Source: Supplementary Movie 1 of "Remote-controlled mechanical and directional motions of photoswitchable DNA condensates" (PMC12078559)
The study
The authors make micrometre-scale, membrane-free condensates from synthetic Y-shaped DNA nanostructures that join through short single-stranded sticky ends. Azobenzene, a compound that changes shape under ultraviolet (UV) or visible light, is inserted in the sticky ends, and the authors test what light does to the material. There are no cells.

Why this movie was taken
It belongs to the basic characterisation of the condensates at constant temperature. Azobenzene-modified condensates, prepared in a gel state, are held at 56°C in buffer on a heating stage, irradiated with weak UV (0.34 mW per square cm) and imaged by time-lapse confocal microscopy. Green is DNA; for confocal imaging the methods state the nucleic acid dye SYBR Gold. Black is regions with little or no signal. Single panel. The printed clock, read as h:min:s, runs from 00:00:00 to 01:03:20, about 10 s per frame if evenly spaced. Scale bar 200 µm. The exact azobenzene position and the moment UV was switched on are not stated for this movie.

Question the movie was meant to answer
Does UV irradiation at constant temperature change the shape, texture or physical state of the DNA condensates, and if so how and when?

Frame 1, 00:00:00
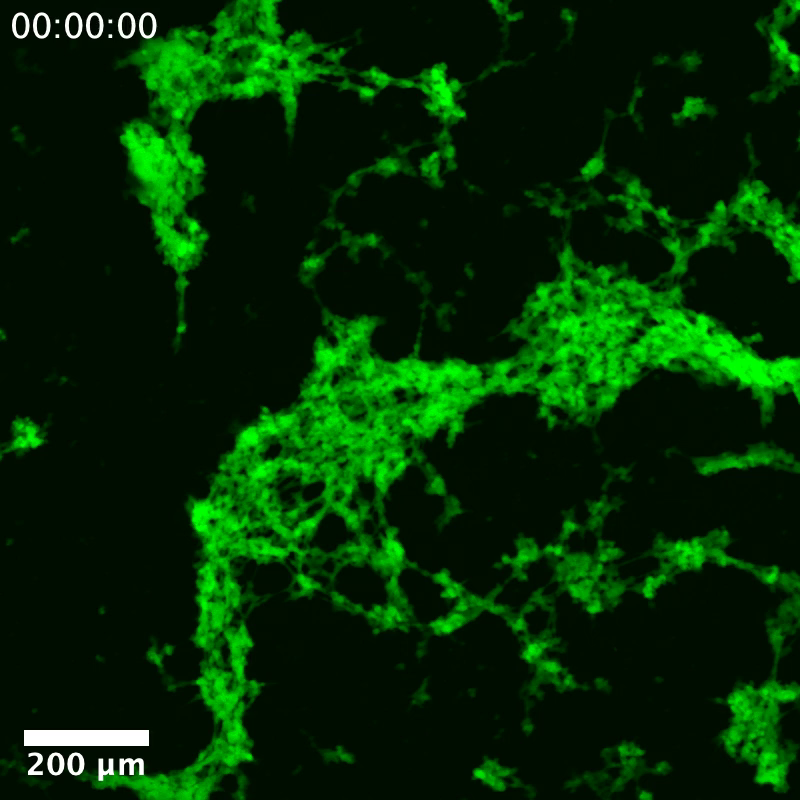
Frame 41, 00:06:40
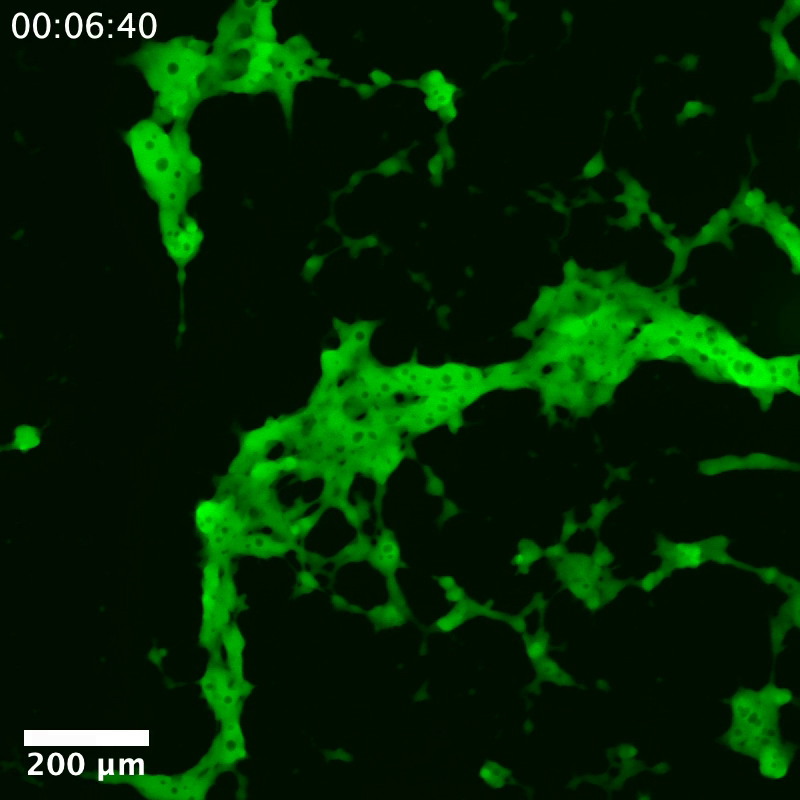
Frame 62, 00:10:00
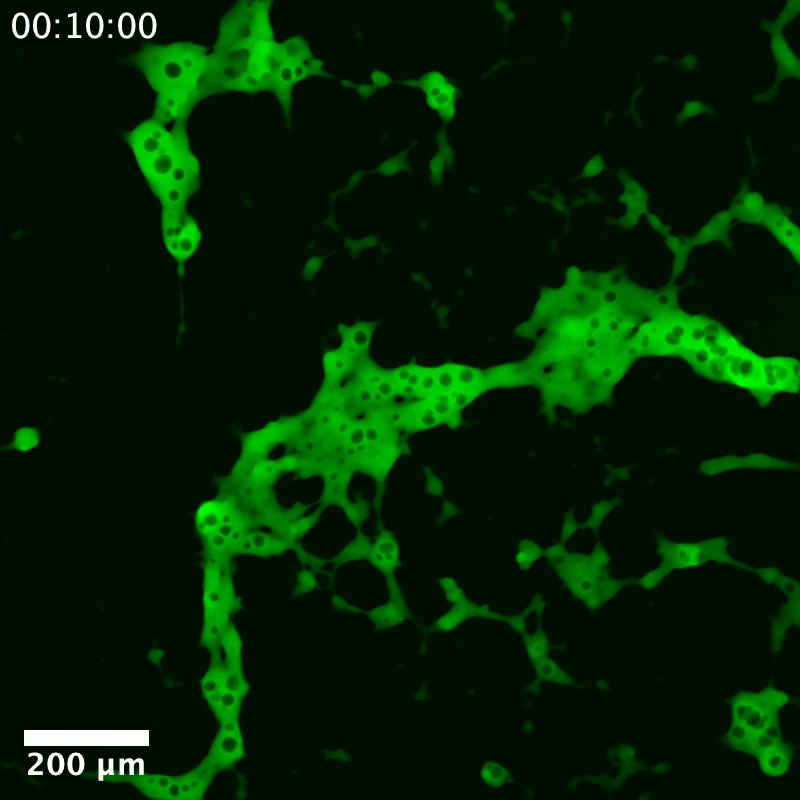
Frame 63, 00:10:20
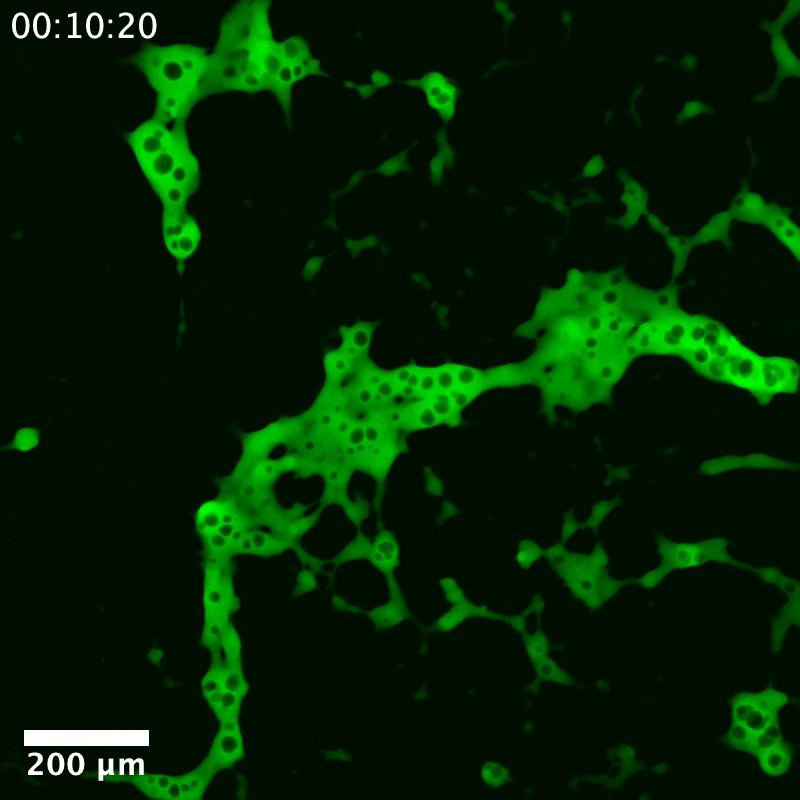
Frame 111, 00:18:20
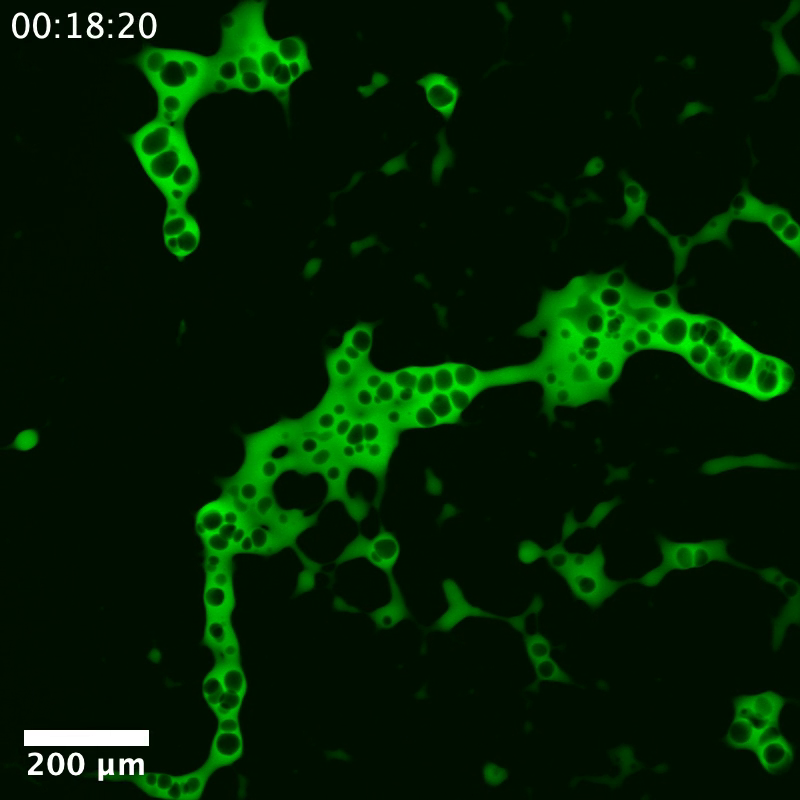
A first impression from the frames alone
The bridge thins at a slowing rate for an hour without beading or breaking, unlike a simple liquid thread. Seen (widths from the notes): about 40 µm at the start, 35 at 10:20, 25 at 18:20, 19 at 26:20, 15 at 34:20, about 10 at 50:20 and 6-10 at the end. Each 8 minute interval from 10:20 to 34:20 removes about 20-30% of the remaining width, so thinning looks closer to exponential than linear. By the end the thread is many times longer than wide, yet stays straight, smooth and pocket-free, while other thin strands broke earlier. Established: a simple viscous thread thins roughly linearly and a long free one tends to bead, whereas a viscoelastic thread thins exponentially and resists beading. Inference: the DNA phase may keep elastic memory of many minutes although it flows and fuses. Contact with glass, dissolution, or feeding from the lobes could also give a slowing curve.

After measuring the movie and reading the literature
DNA bridge thins slowly, then begins to neck
In one movie, a single strand of light-softened DNA gel thins for an hour at a slowing rate without breaking, but it starts to pinch near one end and nearby loose pieces also shrink in place, so the slowing does not show elastic memory.

What could not be tested comes first. The movie has no depth stack, no bead tracking and no unlit control, and it holds one such bridge. Its mechanics are therefore inferred.

Under weak UV the rough DNA gel melts into a smooth liquid full of pockets, and one strand joins two large masses for the whole hour. Its slowing is real: width averages 34 µm at 8-14 min and 7.7 µm at 56-63 min, and speed falls from 1.68 to 0.23 µm/min by 50-56 min. Other brightness thresholds agree. Exponential beats linear in 41 of 41 columns over the hour, and in 30 of 41 after 30 min. It does not break on camera.

The description fails in two ways. A single exponential is not the best curve: a power law fits the median better. And the thread is not smooth at the end. A spindle remains on the left while the right side necks; the signal ratio between them drops from 0.93 to 0.14 and the minimum's relative thinning rate rises. At 10 min the bridge was only 1.3 times the length at which a thread is expected to become unstable, so its early smoothness proves little.

Shrinkage is also not confined to the bridge. At 32-56 min all 14 measurable separate pieces shrink, 13 of 14 stay within 2 µm, and only 1 becomes more than 10% rounder. This fits dissolution of held pieces. But their median loss, 0.17 µm/min, is about half the bridge's 0.32, only 7 of 14 reach half its rate, and smaller pieces lose less. Dissolution can explain part of the late curve, not all. I also withdraw a comparison of decay times between strands, because times vary as much along a single strand.

Viscous flow is fast enough in order of magnitude: about 13 s/µm is needed early and 57 late, against published 0.9-26. This depends on a scale bar that does not obviously match the stated 50x lens.

The paper already calls this 'viscous threading' followed by dissociation. Fig. 3b gives about 56°C, the movie's temperature, as the dissolving point of one UV-treated motif, though the movie's motif is unstated. Fig. 2 and Supplementary Fig. 7 show rounding, not this bridge. Four other movies gave no comparable case.

I judge a draining viscous bridge in a slowly dissolving network about 60% likely, glass contact 20%, elastic memory 10%. What is new is one measured curve and a late neck. A depth stack and bead tracking would decide.

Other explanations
1. ELASTIC MEMORY, about 10%. Needs a stress or bead test: cannot be run. For: exponential beats linear in 41 of 41 columns over the hour; straight, fairly uniform thread to about 40 min. Classical width ~ exp(-t/3 relaxation time) would give about 10 min from the 32 min decay. Against: better non-exponential fits, the late neck, background shrinkage. The strand comparison is weak and I no longer lean on it: decay times range 8-32 min at 4 places in one broken tail, 10-45 at 3 places in another, and 96-120 min in dim right-hand strands (2 columns), and one tail value (32) equals the bridge's. Polymer threads can also end quasi-linearly or blister.

2. GLASS CONTACT of the bridge, about 20%. Needs a z-stack: cannot be run. For: 13 of 14 pieces immobile and unrounded. Against: width retreats continuously; peak signal scales with width late (exponent 0.81 at 39-51 min, 1.04 after), as for something thinning in depth too. That does not separate a thread from a shrinking cap.

3. FADING, FOCUS or TILT as main cause, about 8%. For: bulk signal falls 190 to 108; a fixed threshold loses the neck by 58 min. Against: half-maximum width is self-normalised and other thresholds agree. Drift in depth could exaggerate the right-hand neck and was not separable.

4. STIFFENING, about 2%: nothing shown for it.

Scale caution: Methods state a 50x objective on an FV1000. From general knowledge a 1280 µm field suits a 10x lens, so lengths might be overstated up to 5-fold. Ratios and fits survive; the s/µm comparison would not (about 5 times higher values needed).

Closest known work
NEAREST: PMC12078559 (source, opened): the same movie, called 'viscous threading'. Left as new: only the width-time measurement, late neck and background shrinkage for 1 bridge.
PMC10044877 (opened): Y-motif DNA droplets, viscosity/surface tension 0.9-26 s/µm from fusion. Same material class; no UV, no bridge.
PMC9611572 (opened): theory of a polymer thread between two large immobile droplets, exponential then quasi-linear. Same geometry; long polymers, no dissolution.
PMC8514506 (opened): network relaxation 45-396 ms in four protein or polymer condensates; different materials.
PMC10275875 (opened): vacuoles in DNA nanostar droplets; no thread in passages returned.
Searches (titles and abstracts only) returned no thinning curve for a DNA condensate bridge.

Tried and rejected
A first width script crashed on unbounded profiles, replaced in a check. Columns x 540-550 dropped (lobe merges in). Times before 8 min left out (porous texture). Fixed brightness threshold rejected (fading erases the neck). A claim that most late thinning is background loss was narrowed after piece-by-piece counts. A claim that different decay times between strands argue against elasticity was withdrawn as weak, since times vary as much along one strand. Six of 20 pieces were excluded as too dim by 56 min, so the counts favour brighter pieces. Square-root width is the best of four simple transforms for the neck after 30 min (R² 0.997); no mechanism attached. Method control: the tail and top strand visibly broke and the same kind of width profile followed them to extinction.

